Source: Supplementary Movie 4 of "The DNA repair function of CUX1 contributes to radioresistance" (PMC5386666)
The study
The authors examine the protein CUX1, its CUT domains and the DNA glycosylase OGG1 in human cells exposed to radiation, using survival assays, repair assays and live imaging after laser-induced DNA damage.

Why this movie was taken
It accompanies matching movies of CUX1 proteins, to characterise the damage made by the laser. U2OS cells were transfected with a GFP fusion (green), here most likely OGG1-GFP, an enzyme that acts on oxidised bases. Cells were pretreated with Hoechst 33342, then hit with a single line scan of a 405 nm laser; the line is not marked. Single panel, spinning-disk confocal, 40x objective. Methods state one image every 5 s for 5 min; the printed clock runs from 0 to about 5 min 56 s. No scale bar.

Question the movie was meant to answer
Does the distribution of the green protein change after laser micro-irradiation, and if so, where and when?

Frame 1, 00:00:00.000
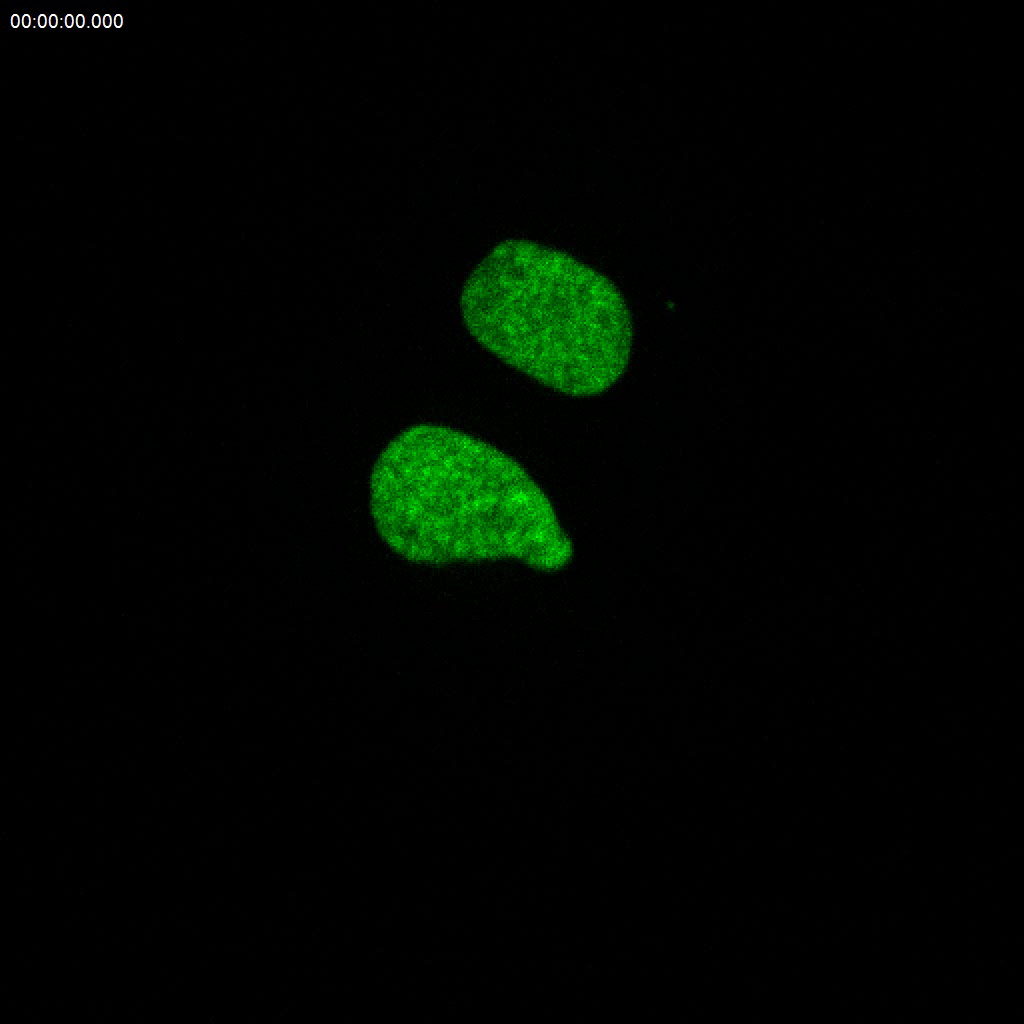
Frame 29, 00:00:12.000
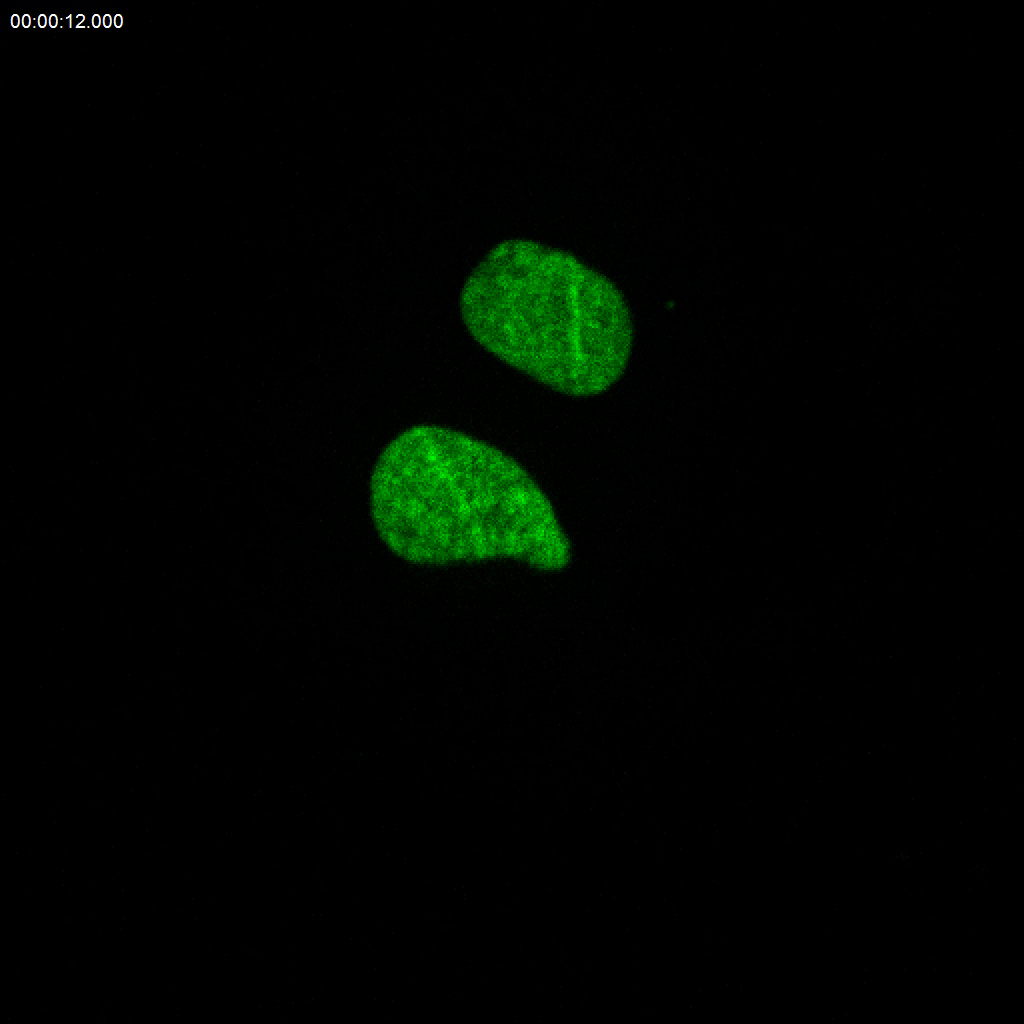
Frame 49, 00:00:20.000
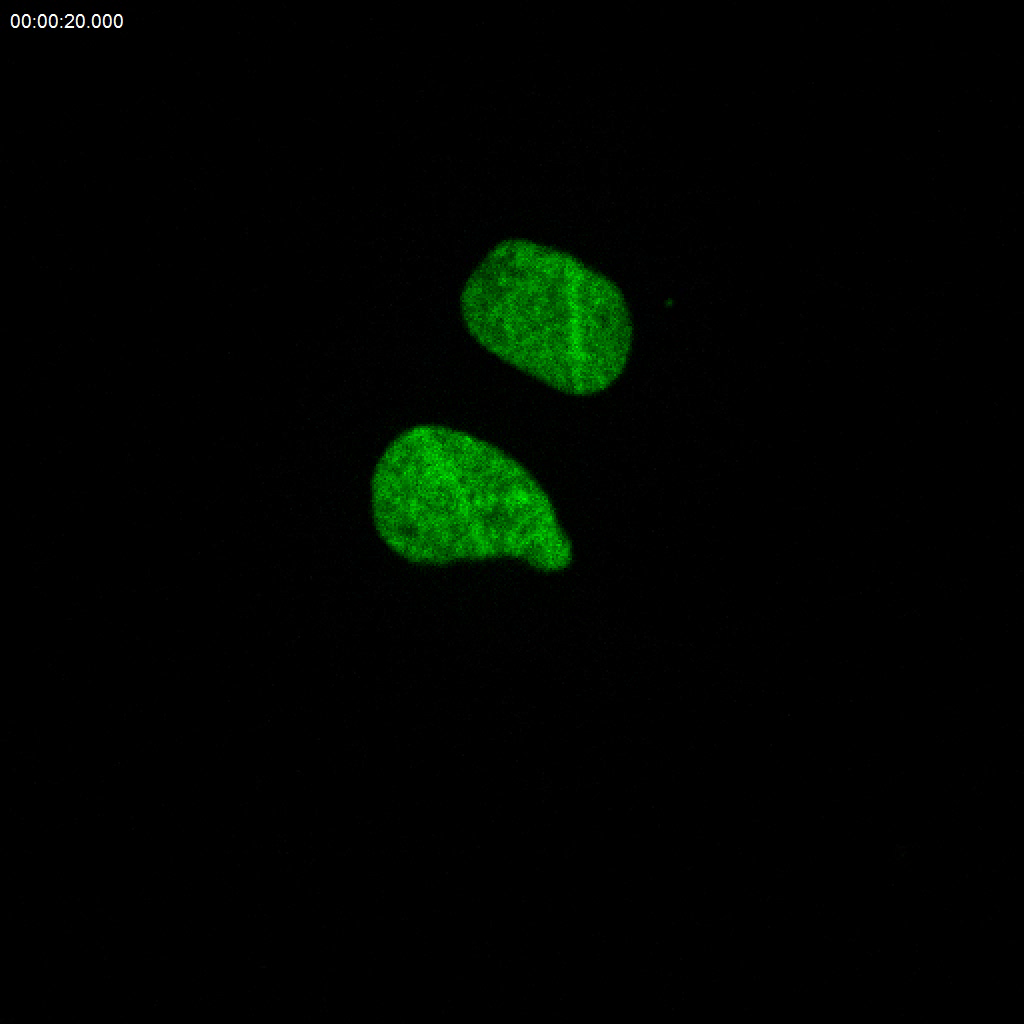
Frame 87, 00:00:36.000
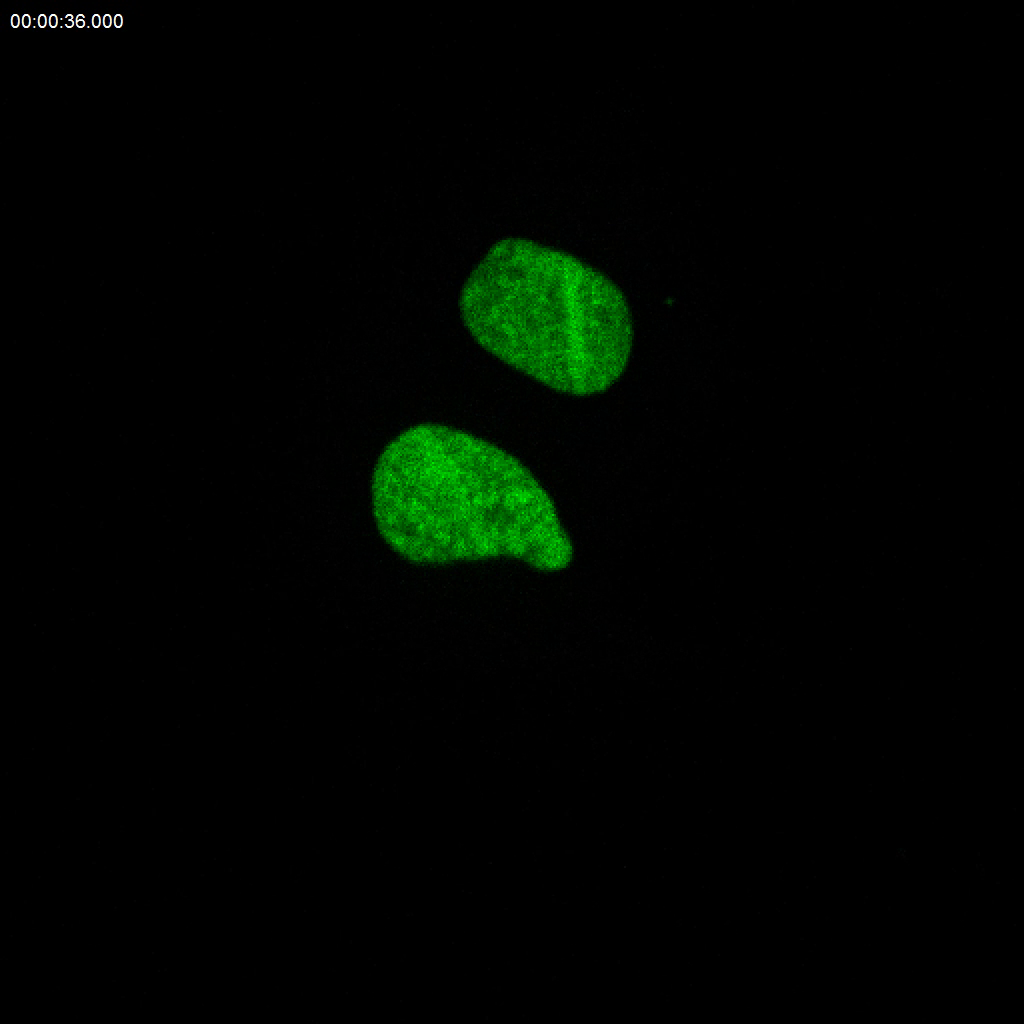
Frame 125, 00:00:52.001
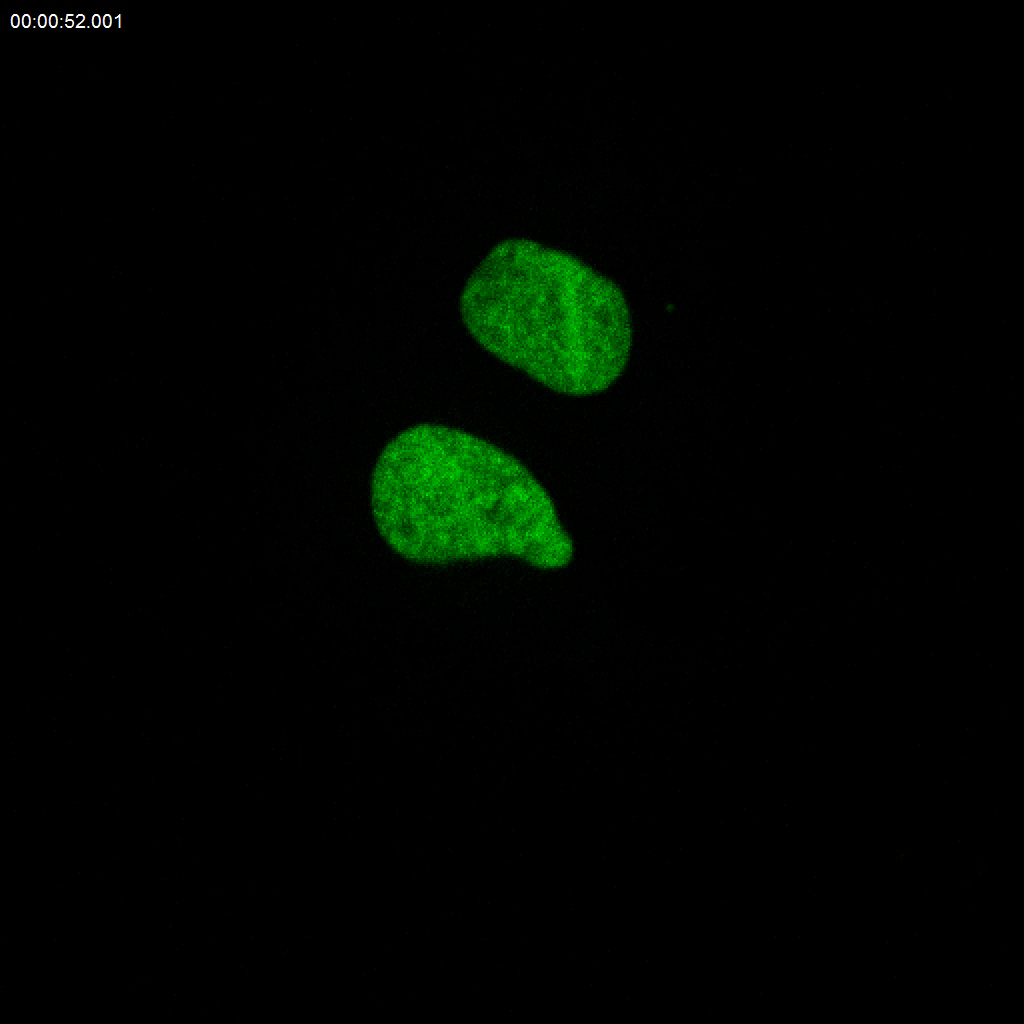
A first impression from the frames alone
The zone that holds the fusion protein nearly doubles in width within about 40 s, with its axis fixed. Seen: the stripe is sharp at 12 s, visibly broader at 20 s, and about twice as wide by 48 s in the rounder nucleus by the notes' measurements. Its axis stays in place and the nuclear outline is intact. In the rounder nucleus the peak holds while the width grows, so total bound protein rises; in the teardrop nucleus the peak falls as the track spreads. Established: PARP1-dependent expansion of laser-damaged chromatin occurs on this time scale in other cells. Inference: the binding substrate itself spreads outward, or the protein rebinds on less damaged flanking DNA. A fixed Hoechst photoproduct should not widen. A glycosylase band could therefore report damaged-chromatin mechanics as well as lesion number.

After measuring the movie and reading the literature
Repair-enzyme stripe on laser-damaged DNA doubles in width
After a laser line damages the DNA, the stripe marked by the repair enzyme OGG1 about doubles in width within 40 seconds in both nuclei filmed; in one of the two, nuclear material on either side also clearly moves apart, which fits the known swelling of damaged chromatin, though swelling was not tested directly.

No movie has a histone marker, a PARP inhibitor or an unirradiated cell, and no sham line was run, so the cause of the widening is untested. The widening itself is seen in 2 of 2 OGG1 nuclei.

In the round nucleus the OGG1-GFP band goes from 9.6±0.4 px full width at 12 s to 18.8±0.7 px at 48 s (tau 16±2 s), while its height stays near 0.45 of base, so the excess OGG1 about doubles. In the teardrop nucleus width goes from 10 to over 20 px, height falls from 0.30 to 0.17, and total excess rises 1.3-1.5 times by 48 s. The axis drifts by 2 px, so it is not strictly fixed. Nuclear edges do not soften and saturation is negligible.

Figure 4B shows these nuclei as OGG1-GFP. All 4 other movies widen, in 3 independent fields: CUX1 10.5 px at 15 s to about 24, Ku 11.9 to about 25, C1C2 9.4 to about 18, and HeLa over minutes. CUX1 and Ku, in the same cells, share a time constant (35±2, 36±3 s), which suggests a common substrate; but Ku is about 2 px wider throughout, so the substrate is not all.

To ask whether material moves, I removed the mean stripe and matched texture blocks on both sides to their pre-laser positions. The flanks separate across the stripe clearly more than along it in 3 of 4 cell units: the round nucleus (2.6 px at 48-56 s), C1C2 and the CUX1/Ku pair (4-7 px). In the teardrop the along-stripe change is nearly as large, so it does not count. The motion is one-sided in the round nucleus and errors are too small because blocks overlap.

Two measurements speak against swelling as the whole answer for OGG1. Half of the widening is complete by 20 s, when flanks have separated only 0.2-0.9 px, and the total separation is well below the 9 px of widening. Early filling of weakly damaged flanks, or a narrow Hoechst product in the first frames (a documented artefact), could supply the rest. I give expansion about 80% as a contributor and about 50% as the larger share.

The nearest result I opened is a photoactivated-H2B line in Hoechst-treated U2OS cells struck at 405 nm, which thickens to a peak at one minute through PARP1-dependent histone ADP-ribosylation. The source paper reports recruitment, not width, and the OGG1 paper I opened measures spot intensity. What remains new is small: an OGG1 band that behaves likewise, and a caution, from 1 of 2 nuclei, that a falling peak need not mean release.

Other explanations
(a) OGG1 filling weakly damaged flanking DNA, or spreading by rebinding: fits the flat peak with rising area in the round nucleus, the fast early widening before flank motion, and the Ku-CUX1 width difference; does not explain the later flank motion, nor the teardrop's immediate fall in peak. Larger share of the OGG1 widening: about 40%. (b) Early narrow Hoechst photoproduct under a broader OGG1 band: a fixed product alone cannot widen or double in area, and Ku widens in the red channel; CUX1 and C1C2 stripes start at only 0.08-0.10 over base, but OGG1 already starts at 0.43, so a contribution that exaggerates widening is possible; about 15% as contributor, under 5% as main cause. (c) Defocus or blur: edges do not soften; under 3%. (d) Whole-nucleus drift or deformation: explains axis shift and possibly all the teardrop flank signal; less likely for the local step in the round nucleus, C1C2 and CUX1/Ku; cannot create the widening itself. (e) Bleaching or display scaling: total signal falls by up to about 8% in the first minute and fits use local base; excluded as a cause of width.

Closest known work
Nearest opened: PMC12276361 (passages): U2OS, Hoechst, 405 nm line, H2B-PAGFP; damaged-line thickness rises to a peak at 1 min, triggered by PARP1-dependent histone ADP-ribosylation, then slowly recondenses. Same cell line, dye, laser wavelength and time scale; differs in marking histones. What is left: only that an OGG1-GFP band widens likewise, in 2 of 2 nuclei. PMC7693665 (opened): OGG1-GFP, U2OS, Hoechst, 405 nm spot; recruitment intensity, no width in the passages read. PMC6392149 (opened): 405 nm photoconversion of Hoechst gives a false green signal; no widening in the passages read. PMC8123590, PMC7498353, PMC12913851: search abstracts only, not opened. PMC4769320 and PMC10916859: tried, not in the open collection.

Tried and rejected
First crop missed the nuclei. First edge and flank script failed on NaN; rerun in a check. Whole-strip flank correlation hit its search limit in drifting cells and could follow the stripe shoulder; replaced by block matching with the mean stripe removed. Automatic choice of one nucleus failed for the touching CUX1/Ku pair ('CUX1bot' a fragment, 'Kubot' a larger wrong region giving the same widths as 'Kutop'); the numbers pool both nuclei and count once. The f1 flank control overlaps the reference frames and, in three films, the first stripe frames, so it is not an independent null (0.84 px in Ku, 0.65 in C1C2). Teardrop exponential fit (36 px) and its widths after 50 s not used. My earlier statement that along-stripe change was at most a quarter of the separation was wrong and is withdrawn.

